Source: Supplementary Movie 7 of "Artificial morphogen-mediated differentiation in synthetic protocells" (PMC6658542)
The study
The authors make cell-free model protocells, membrane-free coacervate micro-droplets of the polycation PDDA and ATP. An acoustic standing wave forms them into a square array on a PEGylated glass base, to which they stick. The authors then expose arrays to chemicals they call artificial morphogens (the surfactant SDS, a polyoxometalate, or both) and follow the droplets.

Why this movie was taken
It is the SDS-only, one-direction gradient experiment. With the acoustic field off, 50 µL of 50 mM SDS was injected at one edge of the 20 × 20 mm chamber, on the left as viewed, and left to diffuse (2.5 mM if fully mixed). The viewing window is about 10 mm from the injection point. SDS forms micelles above about 8 mM. This is a single greyscale optical microscopy view with no fluorescence channel; each ring at a lattice point is one droplet at the start. Droplets average about 68 µm across and are spaced 110 µm centre to centre. No clock or scale bar is visible in the frames supplied; frame interval and playback speed are not known here.

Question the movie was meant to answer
Does the appearance of the droplets change after SDS is added at one side, and if so, when, where and in what way?

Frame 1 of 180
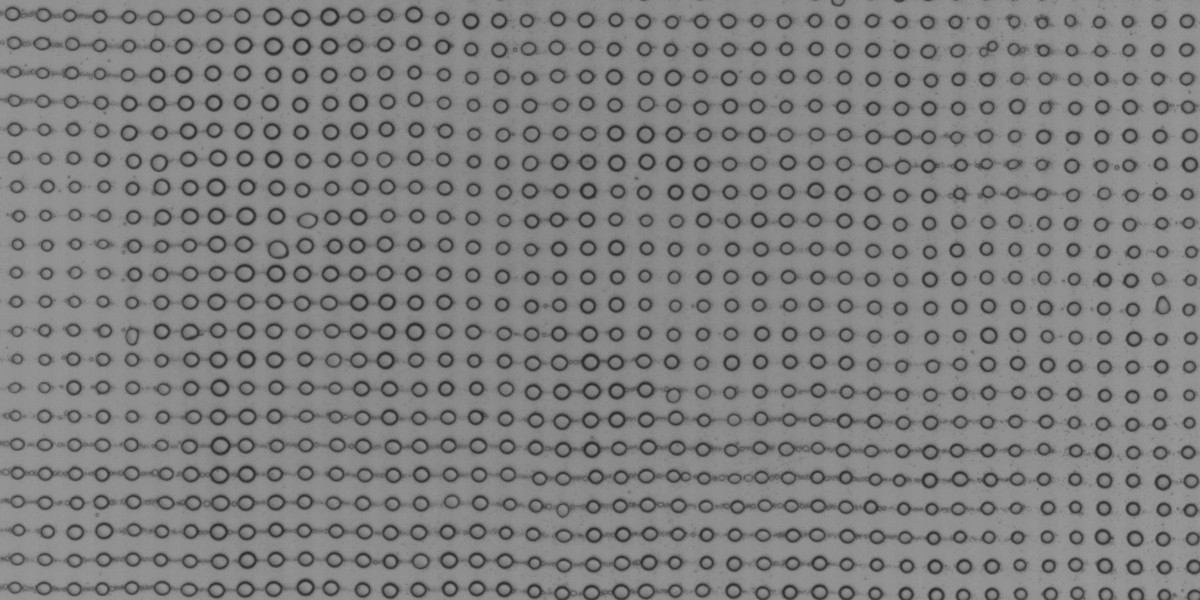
Each protocell here is a membrane-free droplet of PDDA, a positively charged polymer, condensed with negatively charged ATP. Ion pairing between the two, with release of their small counterions, holds together a polymer-rich liquid in equilibrium with dilute surroundings, and interfacial tension rounds it up. With no lipid barrier, small solutes can enter directly. The acoustic field gathered the coacervate at lattice points; with it now off, adhesion to the PEGylated glass should hold the droplets in place.

The experiment asks how this population responds to SDS arriving from the left. SDS is an anionic surfactant, so it should compete with ATP for PDDA, probably releasing ATP and forming a denser polymer–surfactant phase. Whether it acts as monomers or micelles will depend on local concentration.

At present the array looks unreacted. Nearly every droplet is a smooth ring with a clear, even interior, the dark rim arising from refraction at the coacervate–water boundary, and droplets near the source look no different in texture from distant ones. Sizes already vary in patches, and a few droplets are misshapen or off-lattice. Tiny droplets strung along the rows are probably coacervate that never merged into a lattice droplet. These irregularities are the baseline, so they should not be credited to SDS later.

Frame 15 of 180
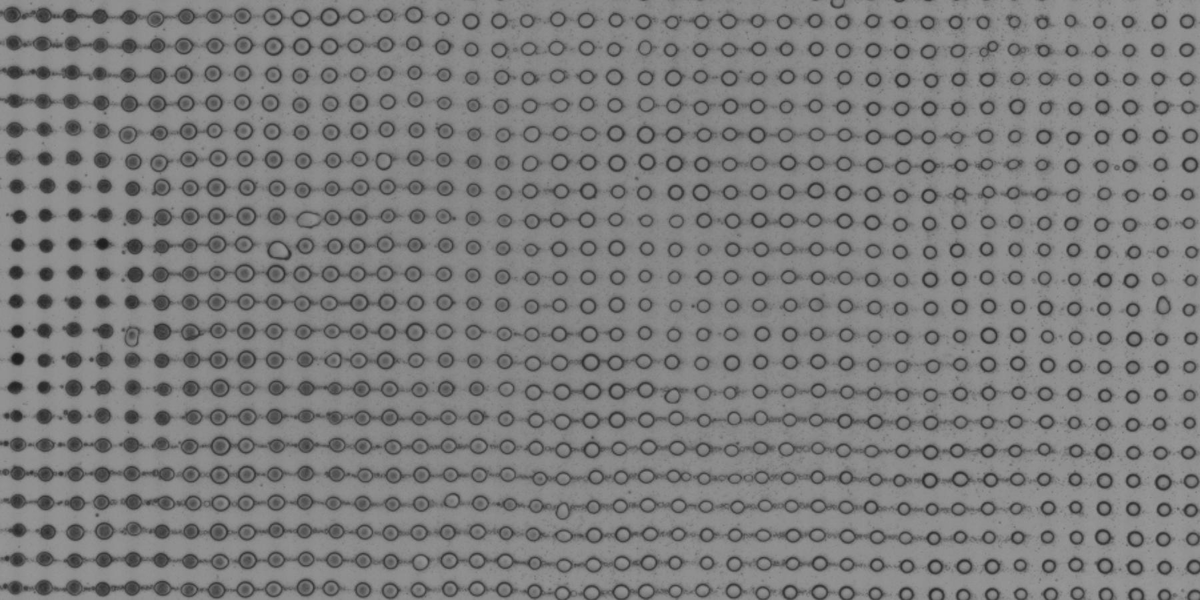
SDS has reached the near side of the array and is turning the protocells turbid from left to right. The four columns nearest the source greyed first, earliest in the middle rows, and are now dark grey, with a few middle-row droplets nearly opaque. Farther in, a clouded centre inside a paler zone marks an earlier stage, fading out about two-fifths of the way across.

A subtler change runs ahead of the clouding. Clear droplets lose part of their dark rim and widen by a few per cent, and this fading is already past the midline. The first dilute SDS is probably softening the coacervate boundary, perhaps lowering interfacial tension so that the domes flatten.

Behind it, dodecyl sulfate is probably displacing ATP from PDDA, so the uniform liquid breaks into polymer–surfactant domains that scatter light. In other work SDS converts such droplets into vesicles (PMC9910039), though no membrane is resolved here. The dark centre need not mean that the reaction starts there: a domed droplet is thickest at its middle, and uniformly dosed droplets in the same study also darken centre first.

Lattice positions hold, so this is conversion in place rather than migration or fusion. The uneven front suggests injection flow helped deliver SDS, since unaided diffusion over 10 mm would take many hours.

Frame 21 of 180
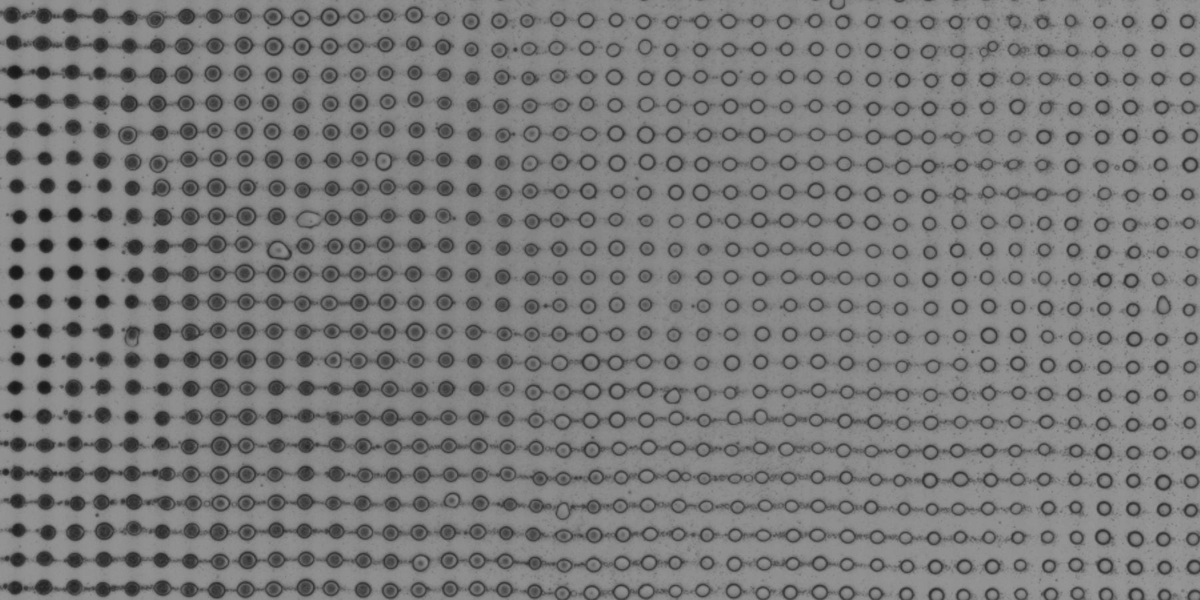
The protocells already reached by SDS are converting further, while the front itself has slowed. The columns nearest the source, especially in the middle rows, have gone from grey to nearly black, and the clouded centres behind the front have darkened. That fits continued SDS uptake and more, or coarser, scattering domains. Clouding has gained about two columns in the upper rows and up to about five at its faintest in the middle rows, less per frame than its earlier sweep. Injection flow has probably died down, and PDDA in the droplets likely binds incoming SDS, leaving less to travel on.

Distance is not the only control. Small droplets near the front, including a few in the middle rows just past the midline, are already almost evenly grey, while larger ones closer to the source keep a dark centre in a paler zone. Small droplets hold less PDDA per unit of surface, so they probably convert sooner. The two largest misshapen droplets still look clear, apart from a faint spot beginning in one.

The rest of the far half has clear interiors and lattice positions hold. Its rims are nevertheless fading, by roughly 15% just beyond the front and less at the far edge, so a dilute influence of the injection has probably travelled well beyond the clouding.

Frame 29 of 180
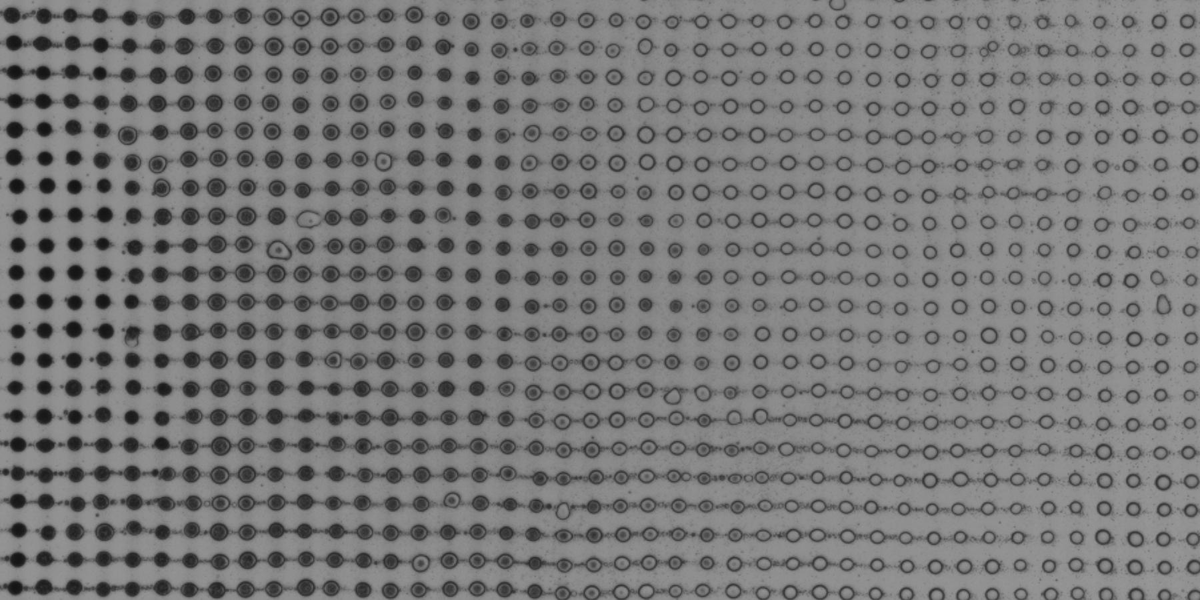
SDS is still moving through the array, and protocells just past the midline are now starting to convert. In the middle and lower rows, clouding has gained roughly three or four columns, while the upper rows lag. The pace resembles that of the previous interval and stays well below the initial sweep, as expected if droplets bind much of the SDS before it can pass on.

Droplet size still matters: small droplets at the front in the middle rows have greyed almost throughout, while larger neighbours show only a central spot. Behind them, near-black conversion has spread to more upper and lower rows beside the source, so uptake there had not finished.

One of the two large misshapen droplets now has a distinct dark spot inside, while the other remains almost clear. At least the first was delayed rather than unreactive. A compact spot in such an irregular droplet hints at locally gathered precipitate, though thickness or lensing could also contribute.

The far protocells keep clear interiors and nearly all hold their places, but the rim fading has now reached the far edge, where contrast is down by about a tenth. Just beyond the front some outlines are turning irregular. This suggests that low SDS, or another solute carried with it, loosens the droplet boundary before any turbidity forms.

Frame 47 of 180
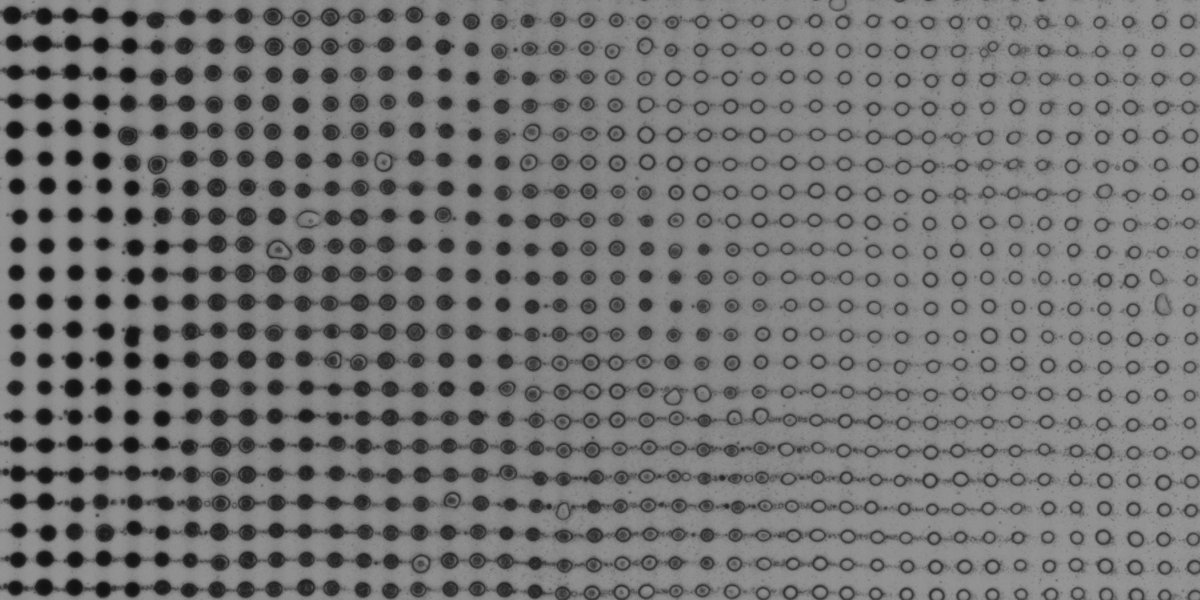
The protocells already exposed are taking up more SDS, while the outer front has nearly stalled. The faintest clouding in the middle rows has gained about one column at most, over more than twice as many frames as the last three- or four-column advance. PDDA behind the front is probably still binding most of the incoming SDS, leaving too little free surfactant to convert fresh droplets.

Near the source, near-black conversion has filled in the lagging upper and lower rows and now reaches about five to seven columns in most rows, consistent with sideways diffusion smoothing the uneven initial delivery. Conversion there also enlarges the droplets: middle-row ones in the first column have widened from about 53 to 63 µm since the start, so SDS entry probably brings water with it. Farther in, many droplets have lost the contrast between dark centre and paler zone, so their thinner margins are probably now scattering too.

A misshapen droplet touching a lattice droplet in the fifth column went from largely clear to near-black within a few frames, suggesting a threshold-like change. Of the two large irregular droplets, one keeps its compact spot and the other remains almost clear, so distance alone does not explain their resistance.

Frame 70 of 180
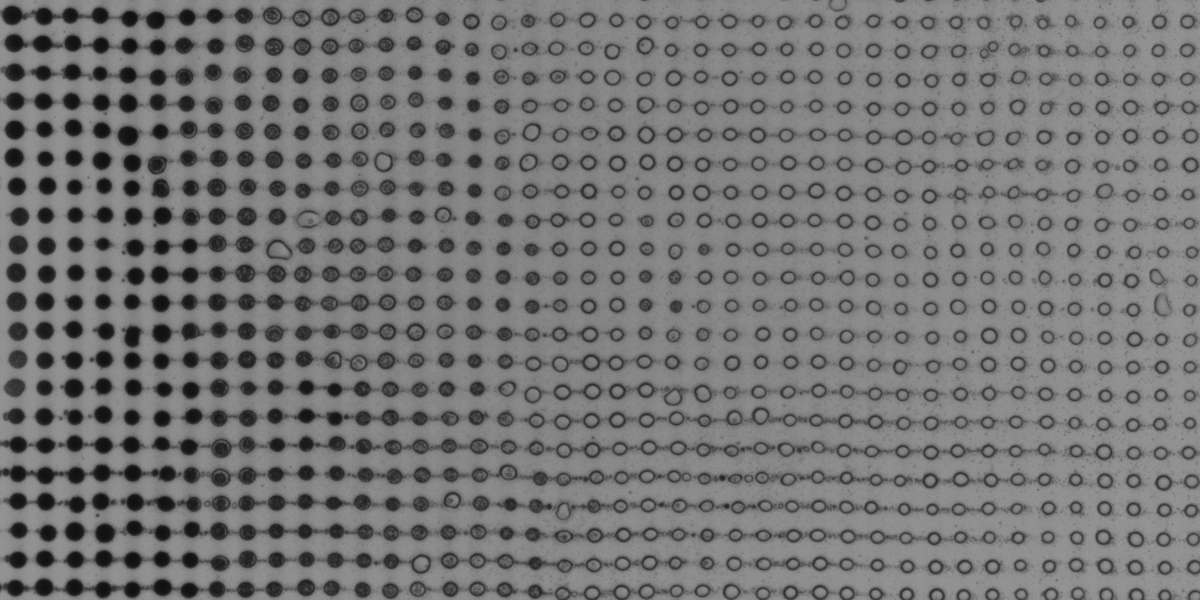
Two different changes now separate the protocells by exposure. Beside the source, near-black conversion spreads by one or two more columns, so SDS supply continues there. Across the middle of the array the haze is resolving. Smooth grey interiors become a mottle of fine dark compartments, and in the larger droplets these give way to a few coarse specks in clear liquid or to an apparently empty ring. Small droplets stay grey longest, and the irregular droplet loses its compact spot.

This corrects my reading of faint clouding as simply an early step toward full conversion. The visible sequence points to coarsening: a fine polymer–surfactant dispersion probably gathers into fewer, larger domains, leaving clearer coacervate between them and a multicompartment droplet. Droplets that lose every speck suggest that some domains also redissolved, as they might if a brief dose carried by injection flow was then diluted or bound elsewhere.

At the source edge, middle-row droplets pass beyond black to a paler, grainy grey and swell, from about 63 to 73 µm across in this interval. Excess SDS may be over-charging and loosening the complex, or a membrane-bounded vesicle may be taking in water.

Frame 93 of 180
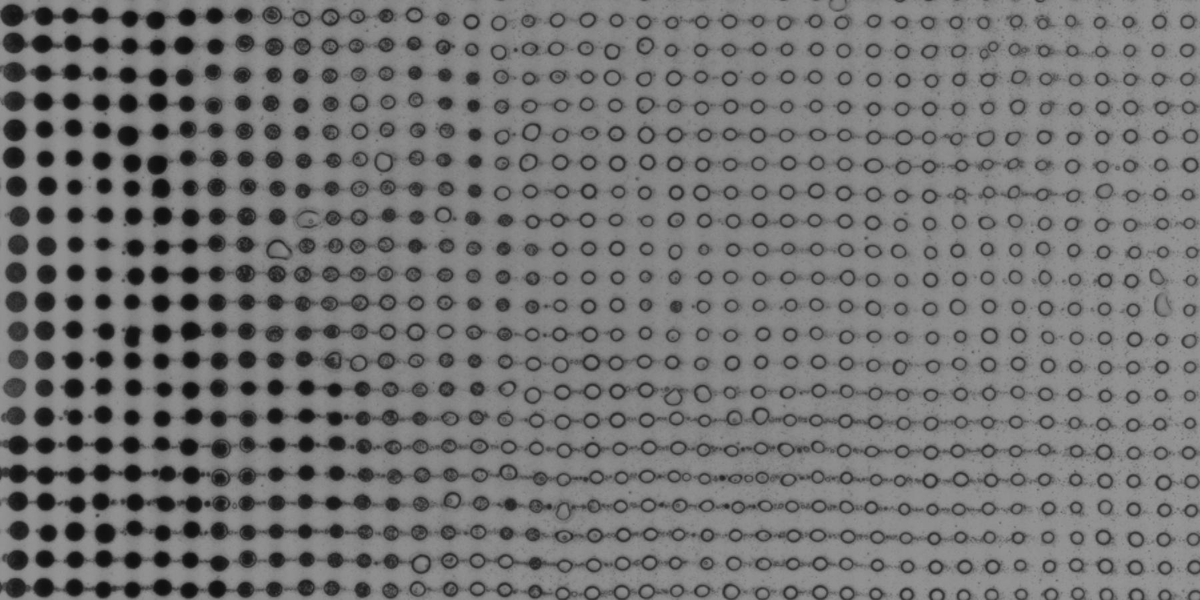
SDS is now driving a second, slower conversion from the source, while coarsening continues beyond it. In the sixth column, two adjoining mottled droplets in the upper rows turned near-black within a few frames, while neighbours one column farther in stayed mottled; a seventh-column droplet followed later. The mottled state is therefore still convertible, and its last step is often abrupt. In other systems SDS binds polycations cooperatively above a critical concentration, which probably explains this. Several small droplets in the lower rows have darkened as far as about the twelfth column, so size still shifts the timing.

Beyond the mottled zone, larger droplets are now clear rings, many holding only one or two dark specks, while scattered small ones stay grey and mottled. The specks suggest that much of the early precipitate gathered rather than vanished; the empty rings leave room for some redissolution after a transient dose.

Next to the source, paling affects more of the first column and begins in the second. Middle-row droplets in the first column are now about 80 µm across, half as wide again as at the start, and grainy. That fits excess SDS loosening the complex, or vesicles inflating. The two large irregular droplets remain clear, but a faint fringe of fine particles is gathering around them.

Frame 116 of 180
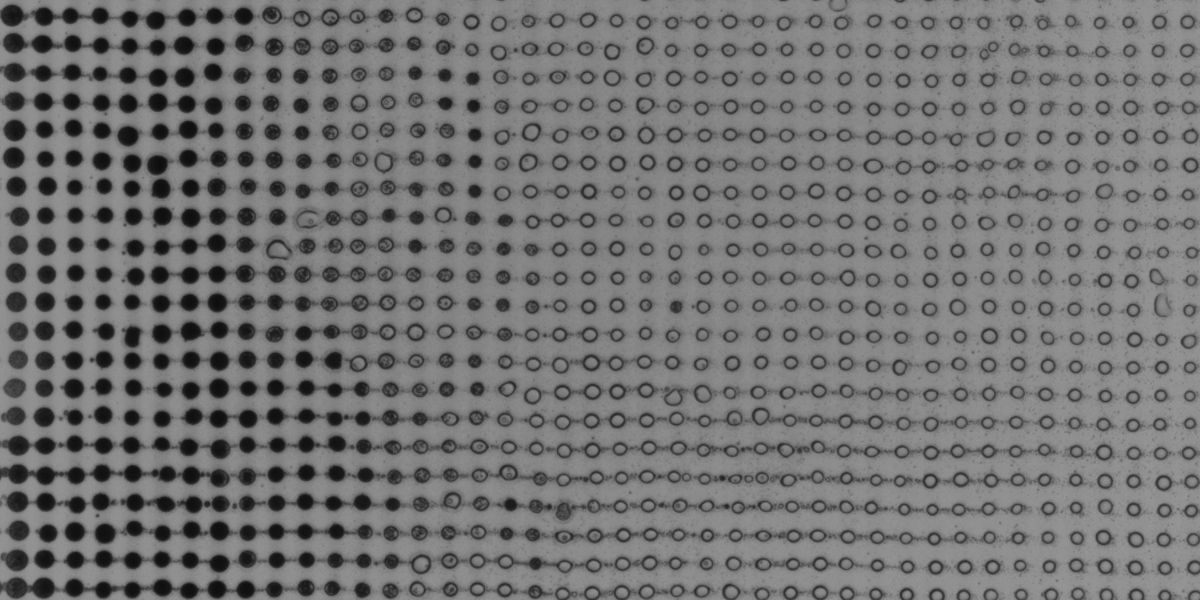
The second conversion advances by about one column, and protocells in the eighth column show how it finishes. In the lower rows, several began with a dark core, sometimes off-centre, inside a paler shell. Over successive frames the shell narrows until the dark phase meets the droplet edge. A sharp, off-centre core is hard to explain by droplet thickness alone, so these droplets probably hold two phases, with PDDA–surfactant complex growing at the expense of the remaining coacervate as SDS arrives. Mottled neighbours in the middle and upper rows also turn near-black, without such a clear core, and widen slightly as they do.

Farther in, small droplets keep darkening ahead of larger ones. In the lower rows, an isolated irregular droplet near mid-array becomes grey and grainy while its neighbours stay clear, so its composition or thinness may lower its threshold. The two large irregular droplets remain clear, although their fringe of fine particles thickens, so material is probably precipitating at or leaving their surfaces.

Beside the source, the paling and swelling of the middle rows peak within this interval and begin to reverse, while the lower rows are still growing paler. The excess that loosened these droplets is therefore passing first where SDS arrived first. The far half keeps clear interiors, with some outlines bulging or shifting slightly.

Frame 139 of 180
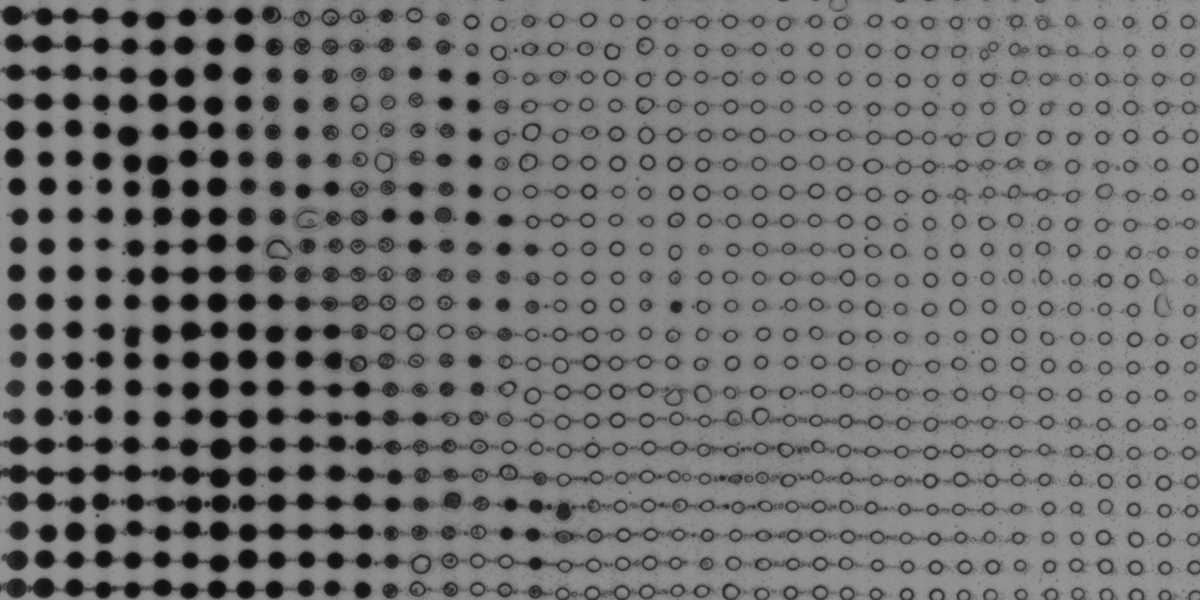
The protocells beside the source keep reversing their swelling: in the middle rows, first-column droplets contract from about 77 to 67 µm and darken again, with a weaker change in the second column. As the injected SDS spreads, free surfactant there may be falling, letting an over-charged PDDA–surfactant complex shed SDS and water and become compact. Vesicles deflating as solute differences even out would look the same, and loosened droplets may also have lost material before collapsing.

Meanwhile the second conversion advances unevenly. Some ninth-column droplets switch from mottled to near-black beside neighbours that stay mottled, and in the lower rows the solid front reaches about the thirteenth or fourteenth column.

Ahead of it, small droplets grey from the early dose become near-black, including one just past the midline, so full conversion is not confined to the source half. The grainy irregular droplet near mid-array darkens and shrinks, while two larger clear droplets turn grainy grey. Local SDS may therefore be rising again here. The large irregular pair stays clear inside but is now plainly ringed by fine particles. Similar fringes surround the droplets that have just turned grainy, as they do around uniformly dosed droplets in the same study, so the fringe probably marks SDS acting at the surface before the interior converts.

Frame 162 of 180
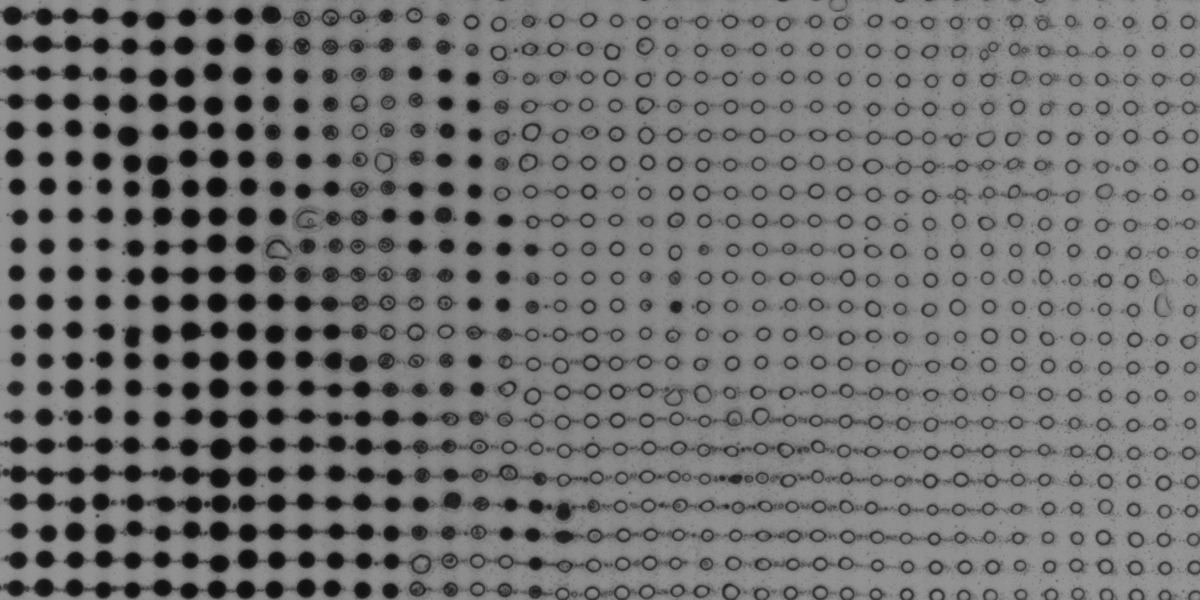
The second conversion is still creeping outward, with protocells switching individually rather than as a straight front. The solid front gains about one column in some lower rows, and more ninth- and tenth-column droplets in the upper and middle rows turn near-black. Some neighbours closer to the source stay mottled, so local SDS dose, droplet size and loading history probably all matter.

One thirteenth-column droplet, touching a droplet already converted, goes from a clear, mottled ring to near-black within about a dozen frames, while the next droplet along its row stays pale. Contact may pass on surfactant or seed the dense phase, echoing the earlier touching pair. However, its neighbour had been near-black for some thirty frames beforehand, so contact alone is not enough and a rise in local SDS is at least as likely.

Near mid-array, another lower-row droplet has become near-black. A small irregular droplet beyond it, about three-fifths of the way across, also goes from a clouded ring to near-black, among clear neighbours. Several small droplets around the midline have greyed, which supports a renewed local SDS rise. Beside the source, first-column droplets contract and darken further, so swelling has not resumed. The large irregular pair is still unconverted, although small dark specks begin in one, and most of the far half remains clear.

